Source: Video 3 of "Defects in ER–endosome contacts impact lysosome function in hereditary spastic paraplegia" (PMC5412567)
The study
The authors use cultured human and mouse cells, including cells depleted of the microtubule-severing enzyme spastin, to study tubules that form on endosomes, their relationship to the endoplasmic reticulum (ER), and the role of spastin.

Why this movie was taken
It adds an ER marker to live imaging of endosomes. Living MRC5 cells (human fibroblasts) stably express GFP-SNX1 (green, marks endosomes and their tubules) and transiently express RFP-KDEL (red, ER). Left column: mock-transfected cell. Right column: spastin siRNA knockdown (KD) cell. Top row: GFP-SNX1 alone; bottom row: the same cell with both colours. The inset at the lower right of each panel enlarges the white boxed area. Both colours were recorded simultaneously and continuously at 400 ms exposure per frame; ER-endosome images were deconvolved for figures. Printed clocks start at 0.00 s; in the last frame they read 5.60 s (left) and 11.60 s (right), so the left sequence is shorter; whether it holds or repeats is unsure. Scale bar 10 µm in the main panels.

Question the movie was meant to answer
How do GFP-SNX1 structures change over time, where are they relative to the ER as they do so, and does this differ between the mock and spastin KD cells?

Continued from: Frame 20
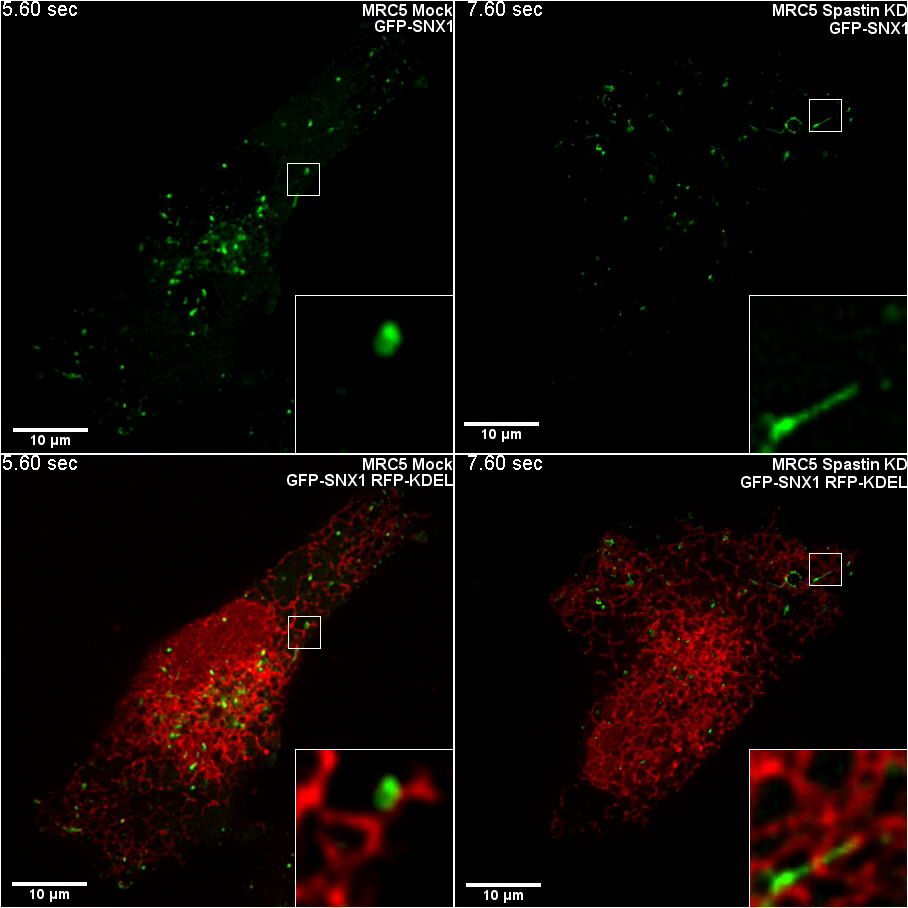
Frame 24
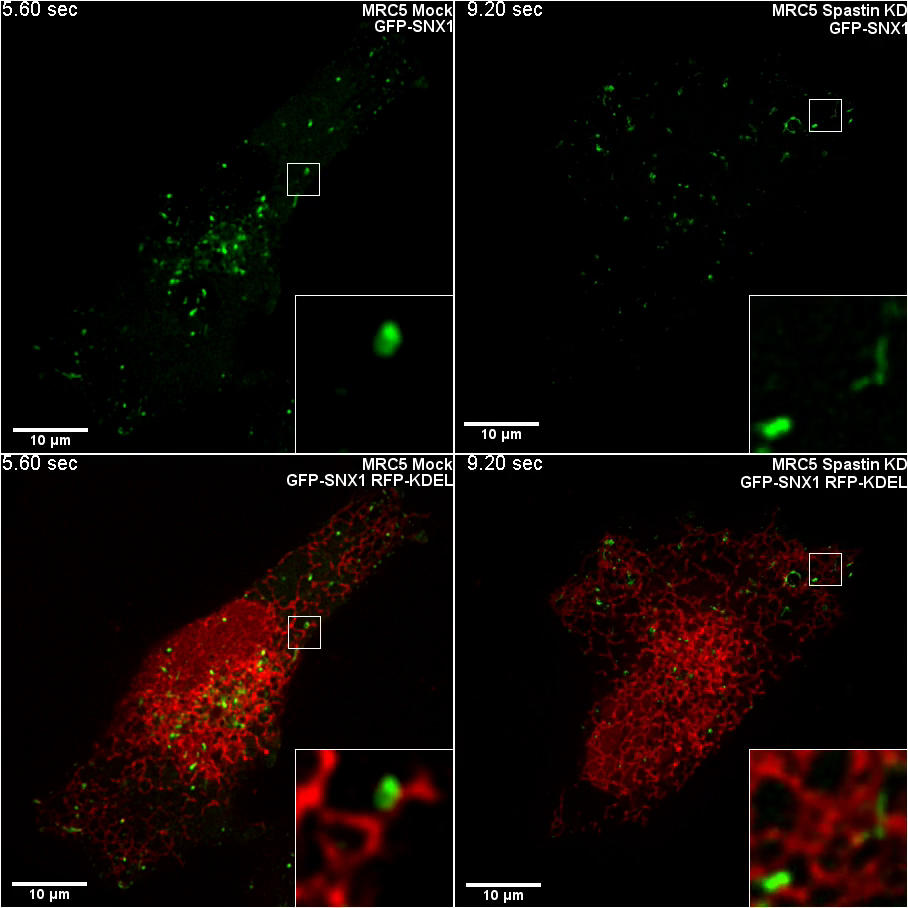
The spastin-depleted endosome finally divides its tubule, so spastin loss has not abolished fission here. At 8.00 s the stalled tip surges about 0.4 µm outward to the small SNX1 spot ahead of it, while SNX1 thins at the neck, a few tenths of a micrometre to the parent side of the ER strand crossing the tubule. By 8.40 s a gap of roughly 1 µm separates the body from the tubule. The freed rod keeps moving outward at about 1 µm/s, widening the gap to nearly 2 µm by 9.20 s, while the parent contracts into a compact, bright body. This sustained separation favours fission over coat loss. The tubule lasted about 6.5 s from its first bud, roughly twice as long as the mock one, which fits delayed fission but rests on one tubule per cell.

The carrier bends sharply at the SNX1 spot, its front turning away while its rear follows the tubule's old path. It is probably motor-driven and switching microtubule tracks there.

The ring-shaped endosome loses its tubule in the same 0.4 s. SNX1 runs along the whole tubule at 8.00 s, but by 8.40 s only a short stub remains, with a faint fragment near the former tip. That tubule had lasted at least 8 s. Division is likely, though no clear carrier can be followed, so coat loss or a focus change remains possible.

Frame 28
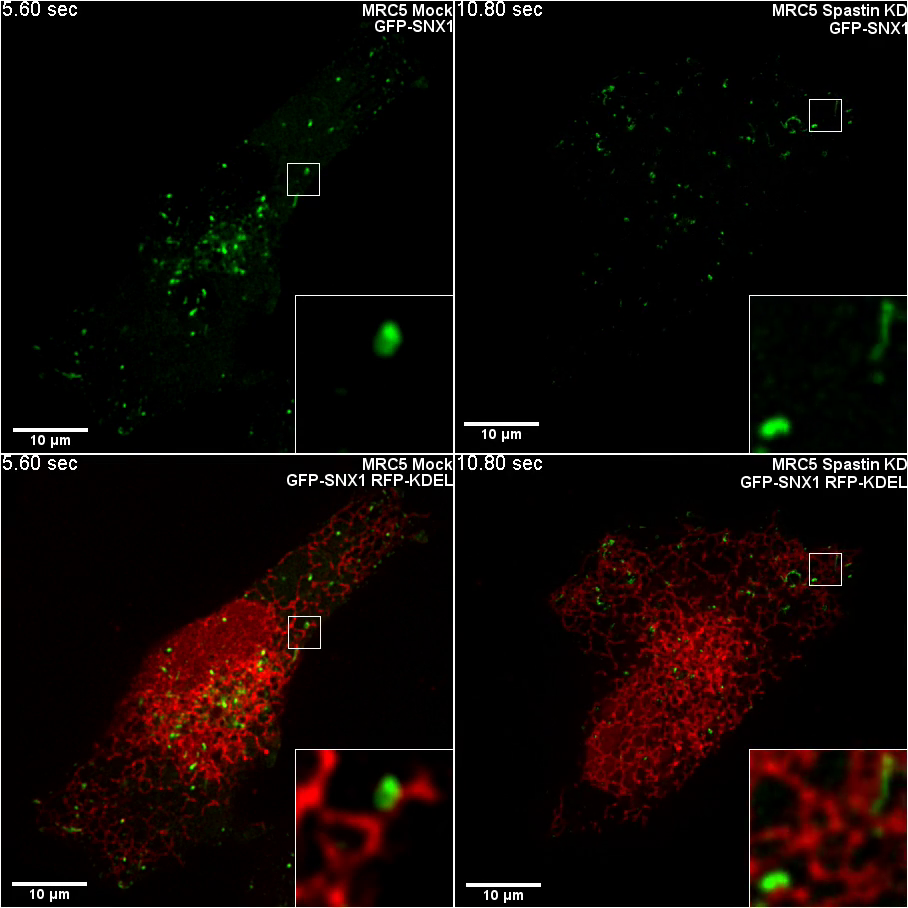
The spastin-depleted cell's carrier completes its turn and then pauses, still separate from its parent. Its bent rear swings into line behind the front by 9.60 s, and by 10.00 s it is a straight rod nearly 2 µm long, lying alongside the ER mesh with its front end overlapping ER. A microtubule beside the ER probably guides it. It then advances little through 10.80 s, whereas the mock carrier sped away within about a second of breaking off, but motor pausing or switching tracks could explain that without spastin.

A gap of about 2.6 µm now separates the rod from its parent, with no visible SNX1 bridge, which strengthens the case for late fission. The parent stays compact and bright but extends no new tubule. As the rod clears its turning point, a faint SNX1 spot is left behind it. This is probably the same spot that lay ahead of the tubule before it broke, because it sits within about 0.3 µm of that position and is just as dim. A second scission need not be invoked.

The ring-shaped endosome has not regained its long tubule and shows only a short spur. The mock panels remain held.

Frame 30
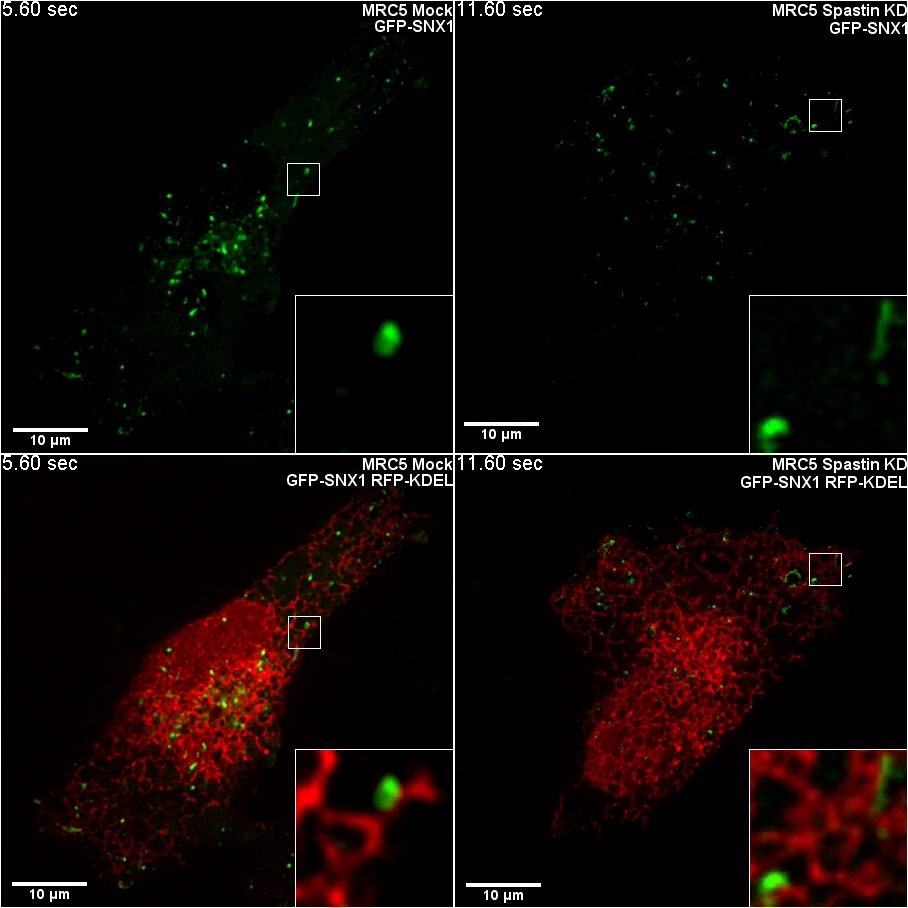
The spastin-depleted cell's carrier stays parked beside the ER, about 2.6 µm from its parent and with no SNX1 bridge re-forming, so the late fission holds to the end. The rod barely moves over 0.8 s, probably because its motors have paused or it is held near the ER. The faint SNX1 spot behind it persists about 0.5 µm away and moves hardly at all, as expected of a separate structure the carrier passed rather than a piece shed from it.

The parent endosome keeps its compact shape. Dimmer SNX1 that lay just below it moves up and touches it, giving a hooked outline. The two may be neighbours meeting or parts of one endosome, but this gives no evidence of a new bud.

Together, the two cells show tubules extending, overlapping ER and dividing with or without spastin, but in the enlarged pair division took about twice as long after depletion. The tubule on the knockdown cell's ring-shaped endosome also lasted at least 8 s before it was lost. That fits spastin promoting timely fission, although so few tubules cannot establish it.

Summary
Sorting endosomes export recycling cargo by drawing SNX1-coated membrane into tubules that break off as carriers. In the mock cell, a pointed endosome extended a tubule from about 0.4 s to 2.8 s across an ER junction. The tubule stalled, then broke by 4.00 s; its parent rounded up and the carrier left by 5.60 s at about 2.5 µm/s. In the spastin-depleted cell, a compact endosome budded at about 1.6 s and extended more slowly to just over 2 µm. It held there, still overlapping ER, from about 5 s to 7.6 s. At 8.00 s its tip surged outward and its neck thinned, and SNX1 had separated by 8.40 s. The carrier turned sharply and then paused beside the ER while the parent compacted. In the same cell, a ring-shaped endosome lost its tubule between 8.00 and 8.40 s, and an edge rod parted from a neighbouring SNX1 spot by 2.00 s. Probably, motors pull the tubules while SNX1 stabilises their curvature, and breakage needs a further step after elongation. Neither motors nor microtubules were labelled, and the mock panels are held after 5.60 s.

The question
The movie answers partly. SNX1 tubules extend, overlap ER and divide in both cells (2.00 and 4.80 s in both; knockdown break by 8.40 s, still separate at 11.60 s). Both breaks probably lay a few tenths of a micrometre to the parent side of an ER crossing: near the ER, but not shown to be at a contact. Attachment lasted roughly 3–4 s in the mock cell, whose point was already present at 0.00 s, against about 6.5 s after depletion; the knockdown ring's tubule lasted at least 8 s. So ER overlap survives spastin loss and fission is probably delayed, not abolished, in line with the longer SNX1 tubules reported after spastin depletion [PMC5179261]. In the study's first movie, without an ER marker, the enlarged mock tubule lasted roughly 8–12 s and the knockdown one about 25 s. The direction is the same, but that mock tubule outlived this knockdown one, so lifetimes vary too much for single pairs to settle it.

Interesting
1. Both tubules stall, then break within 0.4 s of an outward surge of about half a micrometre, and each parent becomes compact afterwards. A burst of pulling may help scission. I am moderately confident in the sequence, less in its cause, since in the mock cell the surge and gap appear in the same frame. Test: image labelled microtubules with faster acquisition, inhibit dynein or kinesin acutely, and laser-cut tubules to measure recoil.

2. The knockdown carrier turns where its front meets a separate SNX1 spot and then pauses beside the ER, so it may switch microtubules there, and spastin loss may disturb that track. The path is clear; a spastin effect is a guess. Test: image carriers, ER and microtubules together, and track many carriers with and without rescue by wild-type or severing-dead spastin.

3. SNX1 outlines ring-like endosomes in the knockdown cell, one with a tubule present from 0.00 to 8.00 s. Slow export could leave endosomes enlarged. I have low confidence, since cells vary and GFP-SNX1 is overexpressed. Test: measure endosome size and tubule lifetime in many cells by electron microscopy and endogenous tagging.

